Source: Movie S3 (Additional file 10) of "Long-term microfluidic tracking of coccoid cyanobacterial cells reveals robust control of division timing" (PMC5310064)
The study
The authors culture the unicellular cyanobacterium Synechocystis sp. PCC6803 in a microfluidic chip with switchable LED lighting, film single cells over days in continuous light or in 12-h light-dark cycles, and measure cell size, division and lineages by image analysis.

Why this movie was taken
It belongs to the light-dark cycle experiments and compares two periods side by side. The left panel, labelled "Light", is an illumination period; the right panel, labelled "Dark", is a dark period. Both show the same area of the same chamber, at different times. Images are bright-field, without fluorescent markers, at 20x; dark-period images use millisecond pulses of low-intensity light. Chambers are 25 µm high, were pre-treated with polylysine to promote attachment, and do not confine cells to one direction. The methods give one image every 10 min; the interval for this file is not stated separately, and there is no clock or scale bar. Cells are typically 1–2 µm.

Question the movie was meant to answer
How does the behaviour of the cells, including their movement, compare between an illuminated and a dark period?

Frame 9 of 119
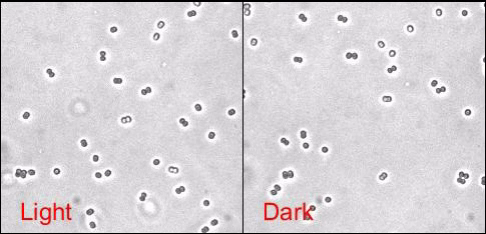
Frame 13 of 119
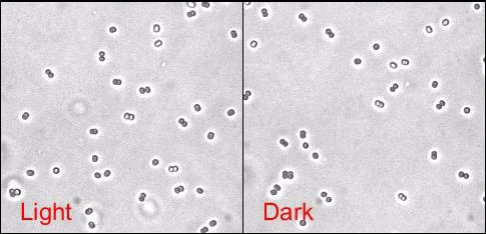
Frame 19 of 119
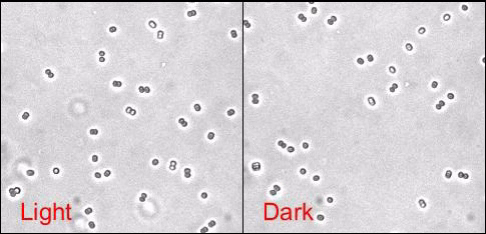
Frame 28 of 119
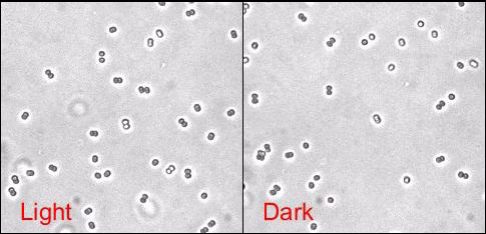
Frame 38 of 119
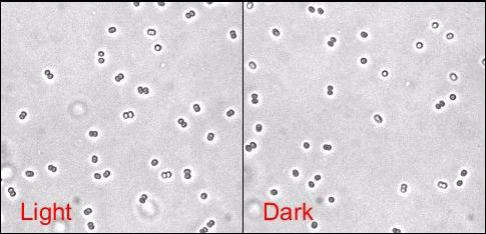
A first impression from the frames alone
A four-cell packet moves and flips repeatedly yet stays in one neighbourhood for almost the whole period. Seen: four joined cells travel, alternate between a flat four-cell view and a bright pair-like view, and release neighbours, yet a matching group is found in the same left-hand neighbourhood from frame 9 to 119. There is some uncertainty around frames 36-47, when it is edge-on or out of view. Single cells and doublets elsewhere come apart over the same period. Established: Synechocystis can divide in successive perpendicular planes, which gives tetrads. Inference: it is probably an undispersed sister tetrad with cell-cell adhesion stronger than its surface grip. Its lack of escape could reflect pili from four cells pulling against one another, or a long surface tether.

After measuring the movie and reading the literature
A four-cell bacterial packet tumbles but stays local
In the dark, one four-cell packet of a cyanobacterium held together and tumbled within one small area for the whole movie, but a few single cells stayed about as local, so being a foursome has not been shown to be the cause.

What the main claim needs first: to say that tetrads are held back because they are tetrads, one must compare several of them with single cells, and alter pili or polysaccharide. Only 1 lasting tetrad was noted in the dark panel, so neither can be done here.

The observation itself holds. The packet can be followed from frame 1 to 119. The doubtful frames 36-47 are clear: it is present, mostly edge-on. It is cut off or lost only at the image border in frames 50 and 54, where identity rests on size and place. It rests at ten spots for 81 of 119 frames and jumps between them. Jumps go with flips: using clear postures only, 14 of 20 moving steps change posture against 2 of 57 resting ones. Its spread is 17 px against 37 px for a random walk with the same steps (p=0.0005), and four of five 60-frame windows agree; the first does not reach significance. A still neighbour excludes stage drift. Yet displacement still rises at long lags, so trapping is not strict.

The explanation is only partly supported. At least one single cell, checked frame by frame, is more confined (0.38 of a free walk; tetrad 0.47), and a second, in a more crowded place, is similar. Retention therefore does not require four cells. The counter-evidence matters as well: only 2 of 14 long mobile dark tracks are that confined, and 0 of 4, 2 of 23 or 1 of 24 with other link limits. The tetrad is therefore at the confined end, and long tracks already favour confined cells. A tetrad effect is not excluded. Against simple slowing, its steps are no smaller than those of singles.

Cohesion in general cannot be judged. One light-panel group of four, apparently two joined doublets, splits at frames 27-28. The doublet in Movie S4 hardly moves in the sampled dark frames, so motility differs between cells. No other opened movie shows a tetrad in the dark.

The source paper already reports more movement in the dark, perpendicular planes, and less separation in clusters of four or more. Its light-dark figures and supplements, all viewed, plot growth and size, not movement. Gonococcal microcolonies losing mobility with size are the nearest mechanism. What is left as new is one measured trajectory: a cohesive tetrad, probably sisters by inference, tumbling locally in the dark, with its cause untested.

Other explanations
Several can act together. 
1. Four-cell pilus tug-of-war or summed adhesion (20%). For: reversals; tetrad more confined than most tracked singles; gonococcal precedent. Against: at least 1 well-checked single is more confined; tetrad rms step (10 px) is not smaller than the 4-10 px of long dark tracks, opposite to simple slowing with size; n=1; pili not visible. 
2. Surface tether or local secreted material (15%). For: MSD flattens; returns near (268,170) at 55-56, 73-76, 78, 95, 119. Against: MSD still rises at lag 64; resting spots shift; returns were not tested against chance. 
3. Different packets replacing each other (3%): possible only at frames 50 and 54. 
4. Stage drift: excluded by the still cell. Passive rocking or flow on a loosely held packet: 5-10%, not testable between frames. 
5. Stronger cohesion of tetrads in general: cannot tell. Sole comparison, a light-panel group of two joined doublets, separates (1 of 1), but it is not a compact 2x2 packet and is in light.

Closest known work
Nearest by finding: PMC5310064 (source, opened): four-cell clusters separate less than doublets; motility rises in the dark. Left as new: the trajectory and tumbling of one cohesive tetrad in the dark. 
Nearest by mechanism: PMC4565587 (opened in part): N. gonorrhoeae microcolony mobility falls with size and vanishes, explained by pili pulling; trapping of small aggregates noted. Different organism and sizes. 
PMC5340875 (opened in part): Synechocystis cells move without bias in the dark; doublets excluded from tracking. 
PMC3763999 (opened in part): motility rises with local secreted polysaccharide; no tetrads in passages read. 
PMC4758948 (opened in part): directional sensing; dividing cells treated as tracking artefacts. 
PMC6755745 (opened in part): flocs in liquid; no tetrad motion in passages read. 
PMC8132470, PMC6224386: search entries only, not opened.

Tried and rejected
Segmentation script of a check gave no output and was redone (9). Automatic tetrad track of a check jumped to the 'Dark' lettering and was discarded for a visually seeded one (18). 
My first report said that 6 of 8 mobile light tracks were confined: withdrawn. Three of the 8 (Rg about 2 px, reversal -0.86 to -1.0) look like split/merge flicker of segmentation; without them it is 2 of 5 at the 22-px limit with <=0.5 (a third was borderline at 0.50), too few for a claim. I also withdraw (428,26) as a firm comparator: ratio 0.50, crowded. 
A tether was considered and not accepted. MSD by size class was not attempted (1 tetrad, biased tracks). The first reader's remark that singles and doublets come apart elsewhere was not counted; one doublet beside the packet does separate at frames 34-35. 
Speeds rejected; S4 labels switch about every 105-109 frames, but the interval may not transfer.

